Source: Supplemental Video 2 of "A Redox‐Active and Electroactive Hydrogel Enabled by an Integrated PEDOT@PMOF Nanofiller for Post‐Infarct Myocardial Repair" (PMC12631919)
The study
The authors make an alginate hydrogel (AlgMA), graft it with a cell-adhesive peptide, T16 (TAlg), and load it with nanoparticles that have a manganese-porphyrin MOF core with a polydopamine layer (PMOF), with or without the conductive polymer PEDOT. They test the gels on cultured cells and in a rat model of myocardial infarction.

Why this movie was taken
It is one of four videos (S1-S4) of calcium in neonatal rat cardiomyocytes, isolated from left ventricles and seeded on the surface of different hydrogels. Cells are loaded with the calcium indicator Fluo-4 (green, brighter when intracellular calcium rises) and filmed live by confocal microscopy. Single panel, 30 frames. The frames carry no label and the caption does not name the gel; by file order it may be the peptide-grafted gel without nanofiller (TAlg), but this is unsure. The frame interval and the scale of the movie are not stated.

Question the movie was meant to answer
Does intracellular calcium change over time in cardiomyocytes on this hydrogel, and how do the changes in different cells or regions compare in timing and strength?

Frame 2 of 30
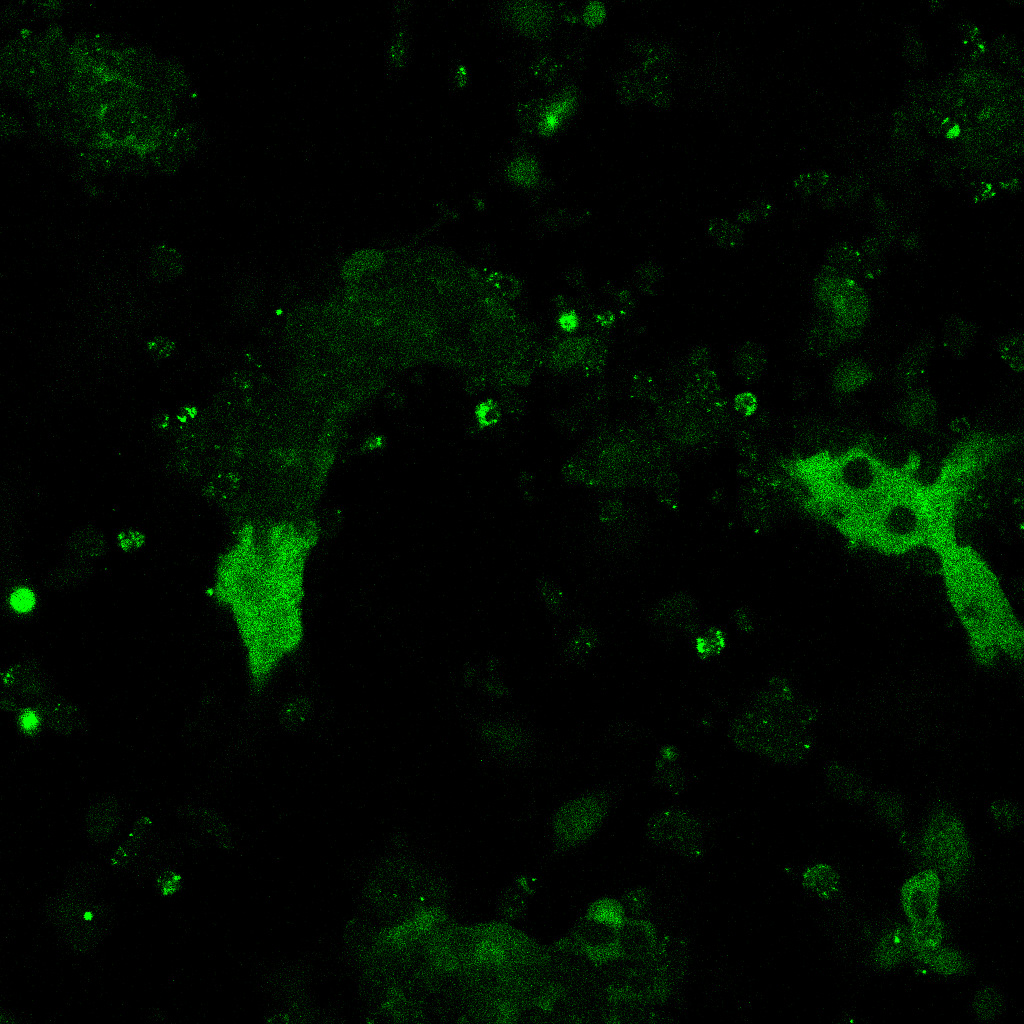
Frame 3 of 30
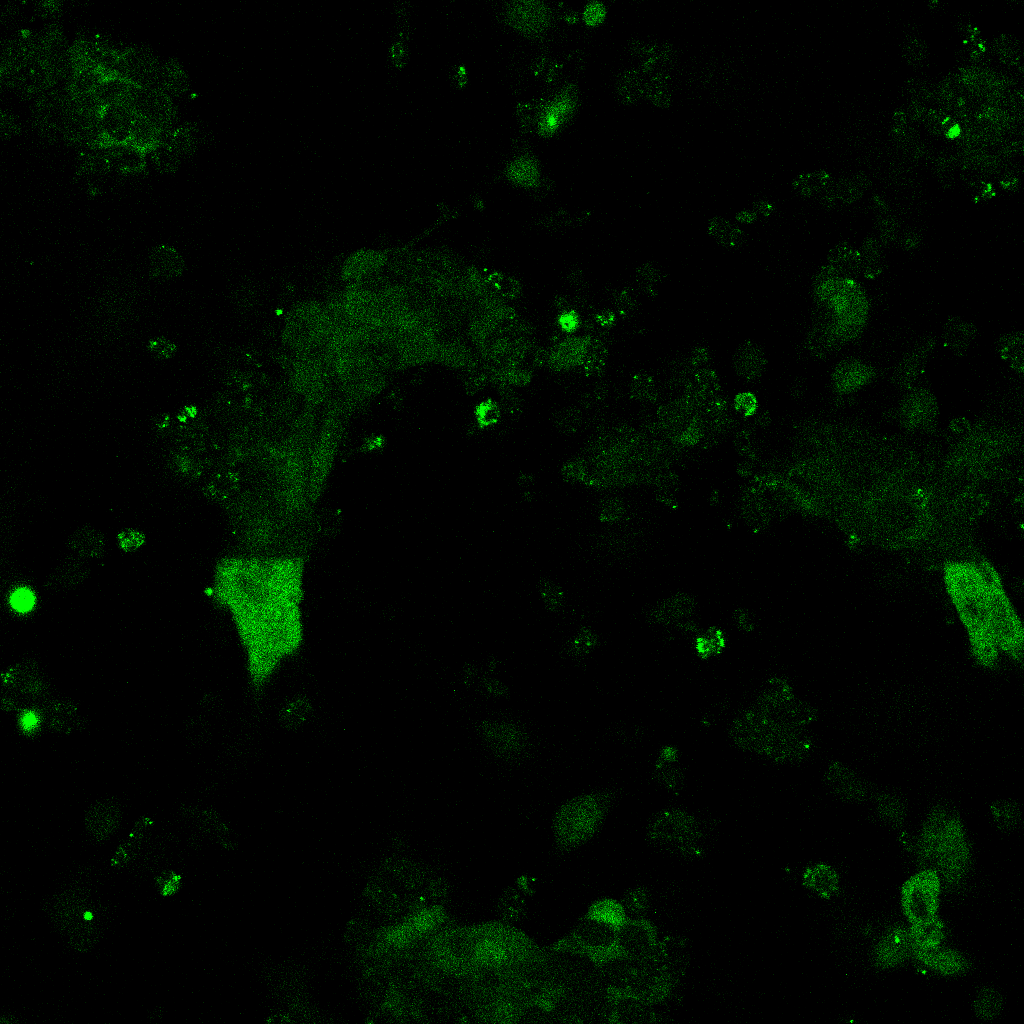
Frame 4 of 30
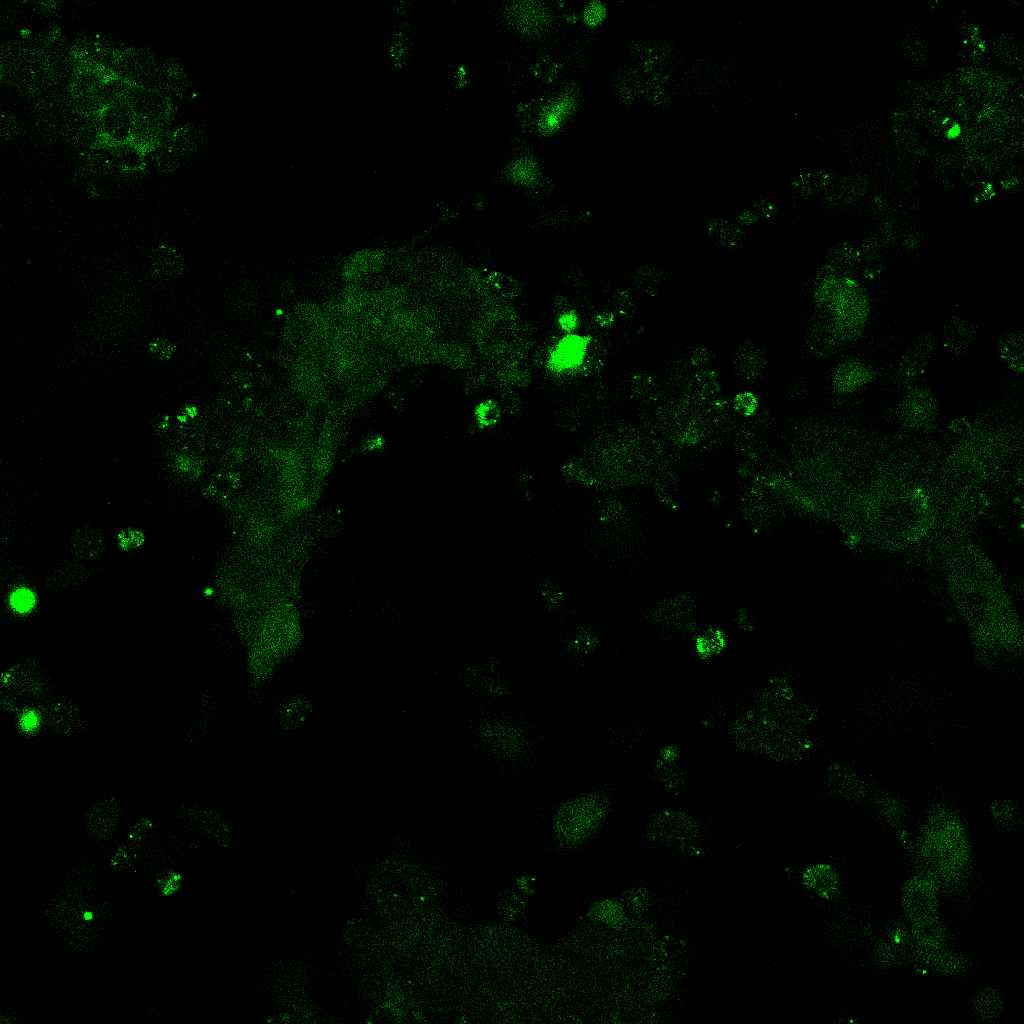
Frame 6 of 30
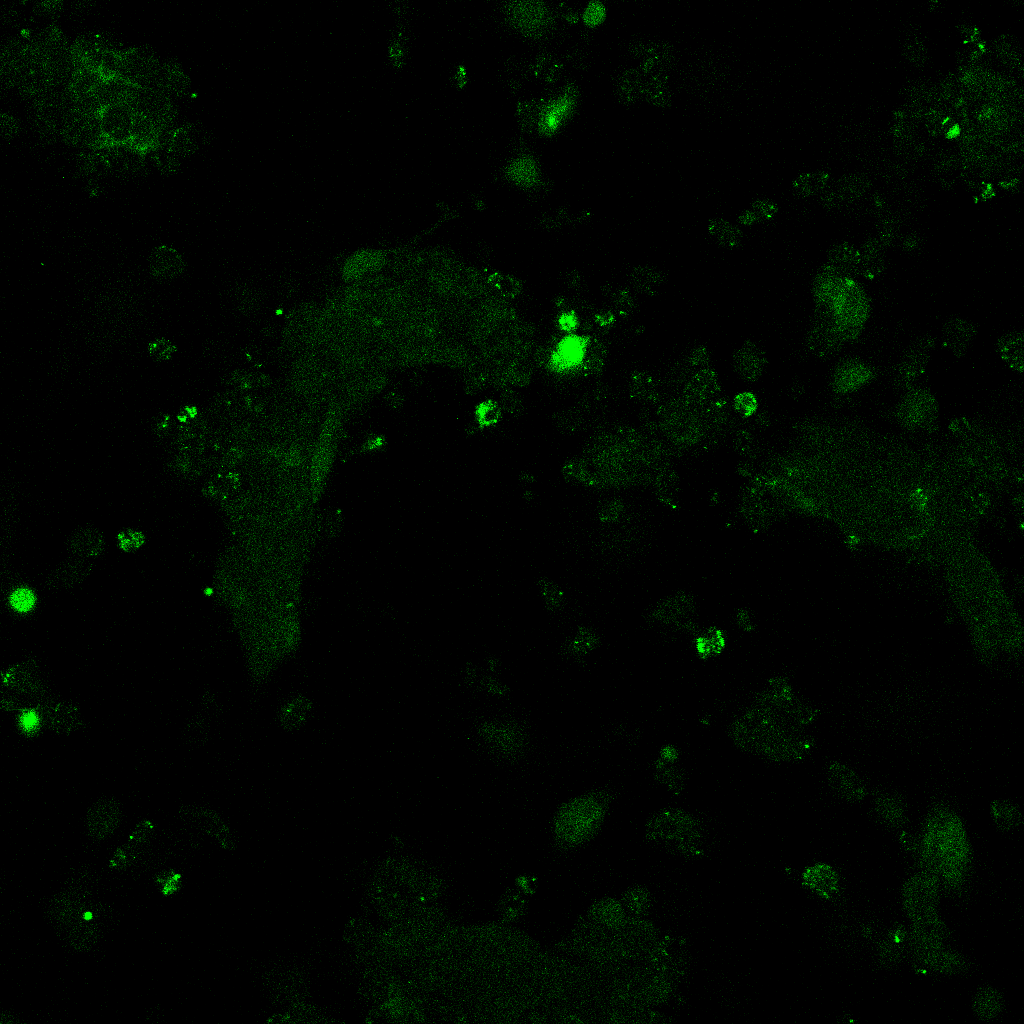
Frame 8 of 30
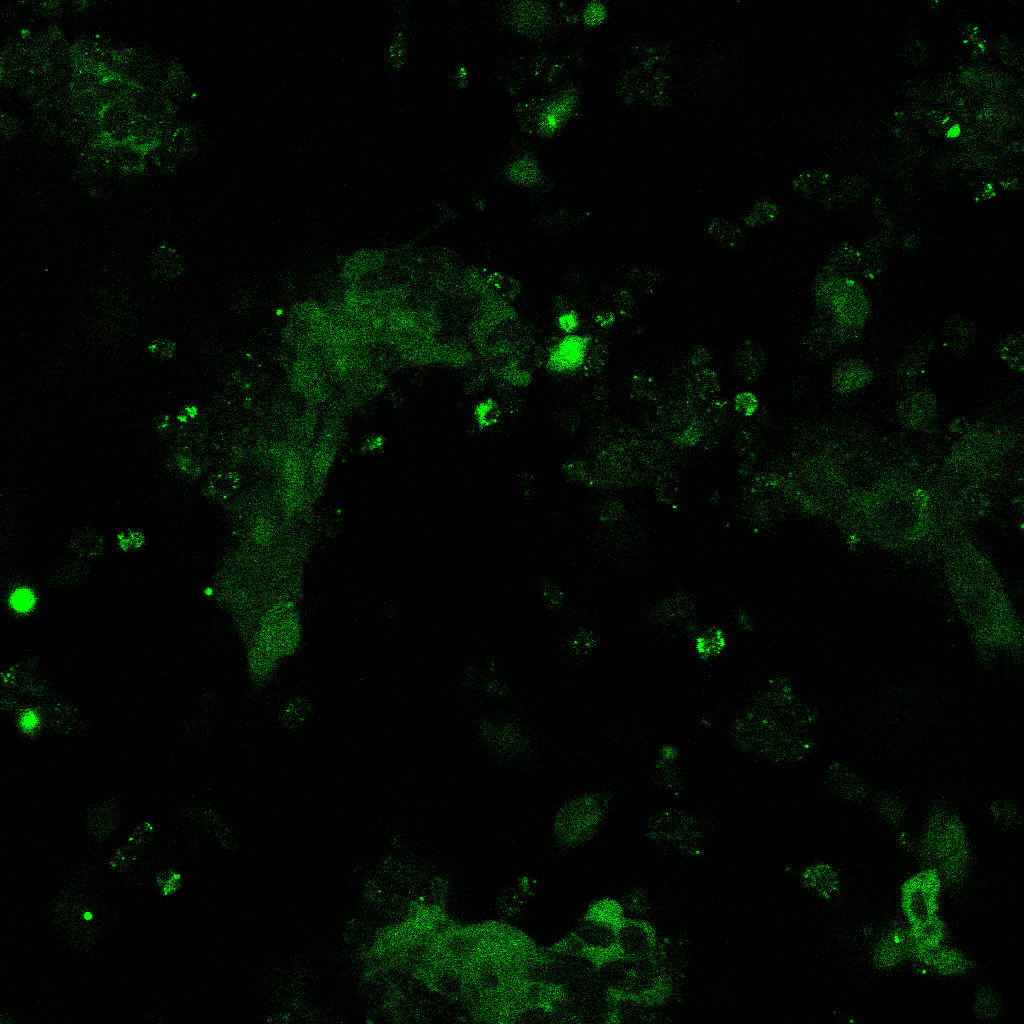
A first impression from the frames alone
All beat onsets may fall in about half of the scan cycle, and paired beats recur at close to one scan period. Seen: level onset borders cross the arch or branched patch in frames 2, 3, 12, 22 and 28. In frames 7, 16 and 25 the bottom groups light while the arch stays dim, and in 17 and 26 the onset lies near the top of the bottom patch. Frame 8 fits the same late window. No border or full-strength flash appears in the upper arch, although a beat early in the scan would produce one. On the line-scan reading, the roughly 11 onsets lie between about 0.4 and 0.9 of the scan. The pairs 2-3, 7-8, 16-17 and 25-26 are all separated by about one frame or slightly more. Inference: chance is a real possibility because paired beats are not independent. Another explanation is that repeated laser illumination of an excitable site sometimes helps trigger a beat, directly, through photodamage, or through local heating if this unlabelled gel contains light-absorbing PEDOT or polydopamine. The notes treated scan phase only as a recording effect, not as a possible influence on the rhythm.

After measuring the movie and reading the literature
Paired heart-cell beats, probably not laser-timed
In this 30-frame movie all eleven beats happen to start in the same half of the microscope's scan, but in three sister movies beats start throughout the scan and beat pairs are not one scan apart, so irregular spontaneous beating explains the pattern better than triggering by the laser, although no laser-off recording exists to settle it.

The test that would settle whether the laser affects the rhythm, recording with the laser off or at another scan speed, cannot be run on these files. What follows is therefore indirect.

Heart cells in this field beat as several patches that light up almost together. The confocal image is drawn line by line, so a beat that starts midway through a frame leaves a level border, dark above and bright below. The first reader noticed that all beats seem to start in the same half of the scan, and that paired beats follow each other after about one scan, and asked whether the laser helps to trigger them.

The observation stands. Steps lie at rows 432-600 of the arch in five frames; in three more the arch is dark to its tip while the bottom patch is bright, and in two the step is in the bottom patch. A decay fit puts 11 of 11 onsets at phases 0.48-0.95, and 4 of 5 short gaps at 0.96-1.19 frames. A fit without hand starts agrees.

The weight is small. A couplet with a gap near one frame repeats its partner's phase. Allowing for this, the arc p is about 0.04 and Rayleigh p about 0.17, and the pattern was chosen from the same data.

The sister movies give 0 of 3 repeats: 13 onsets on TAlg/PEDOT@PMOF (R = 0.07), 14 on AlgMA (R = 0.08), 8 on TAlg/PMOF (R = 0.31). Because their couplets are mostly 1.25-1.55 frames apart, two beats of a pair could cancel a preference, so I tested first beats alone: still none (p = 0.43, 0.90, 0.45). Thirteen visible borders in the PEDOT movie, with no fit, are also spread out (R = 0.13). Against my reading, there are weak hints of structure (S4 later beats p = 0.06; S1 two-peaked p = 0.08-0.10), and with one small movie per gel power is modest.

Figure 3h labels this field TAlg, the gel without light-absorbing filler, which leaves filler heating little room here.

The likely account is inferred: irregular, multifocal bursting, as seen in neonatal rat cardiomyocytes on soft PDMS. The order of arch and branched patch changes between beats, which fits changing start sites. The paper reports and plots the irregular beating but not scan phase; Figure S16's panels could not be opened. I give laser influence about 5-6%.

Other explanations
Laser triggering or photodamage at an excitable site (about 6%). For: 11 of 11 phases in about half the scan; 4 of 5 short gaps near one frame. Against: phases spread over nearly 0.5 of the cycle, not one row; first-to-first intervals are not near-integer; 0 of 3 sister movies cluster. Different excitable sites could give different phases per movie, so pooling (R = 0.04, n = 35) is not used as evidence. Untested: laser-off beating.
Heating by PEDOT or polydopamine in this movie (about 1%). Against: Figure 3h labels this field TAlg; the filler movies S3 and S4 show no clustering, though S3 has 8 onsets and low power.
Early-scan onsets missed (about 1%). Against: no upper-arch border or full-strength flash.
Display, splicing or fitting artefact (about 1%). Against: steps at differing rows stay inside active patches; no repeated frames; automatic fit agrees.

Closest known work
PMC4452796 (opened, passages), the nearest: neonatal rat cardiomyocyte monolayers with Fluo-4 on PDMS or glass. Same: irregular intervals (example 3.55 +/- 1.44 s on PDMS 1:20), pauses between bursts of faster beats, three activation sites in 30 s. Differs: PDMS, confluent monolayers, no scan-phase analysis.
PMC5570338 (opened, passages): infrared optical pacing of human stem-cell cardiomyocytes. Same: light can pace heart cells. Differs: 1860 nm, 20 ms pulses on a fixed spot, not an imaging scan.
PMC2324058 (abstract only): focused femtosecond laser evokes calcium waves in non-cardiac cells.
Left as new: only the untested laser-phase idea, for which no paper was found; irregular bursting is already known.

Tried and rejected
Row-resolved kymographs; three onset fits (two from hand starts, one automatic); Rayleigh, second-harmonic, shortest-arc, couplet-aware and renewal nulls; first and later beats separately; model-free borders in S4; single-patch fits in S1 and S3. Single-patch S1 fits find 14 and 12 onsets with R = 0.05 and 0.08, and S3's main patch 8 with R = 0.36; S1 counts vary from 12 to 14, so it is the least certain movie. Pooling sister phases was dropped as evidence because phases could differ by movie. Laser-off rhythm, laser power and line timestamps are not available.

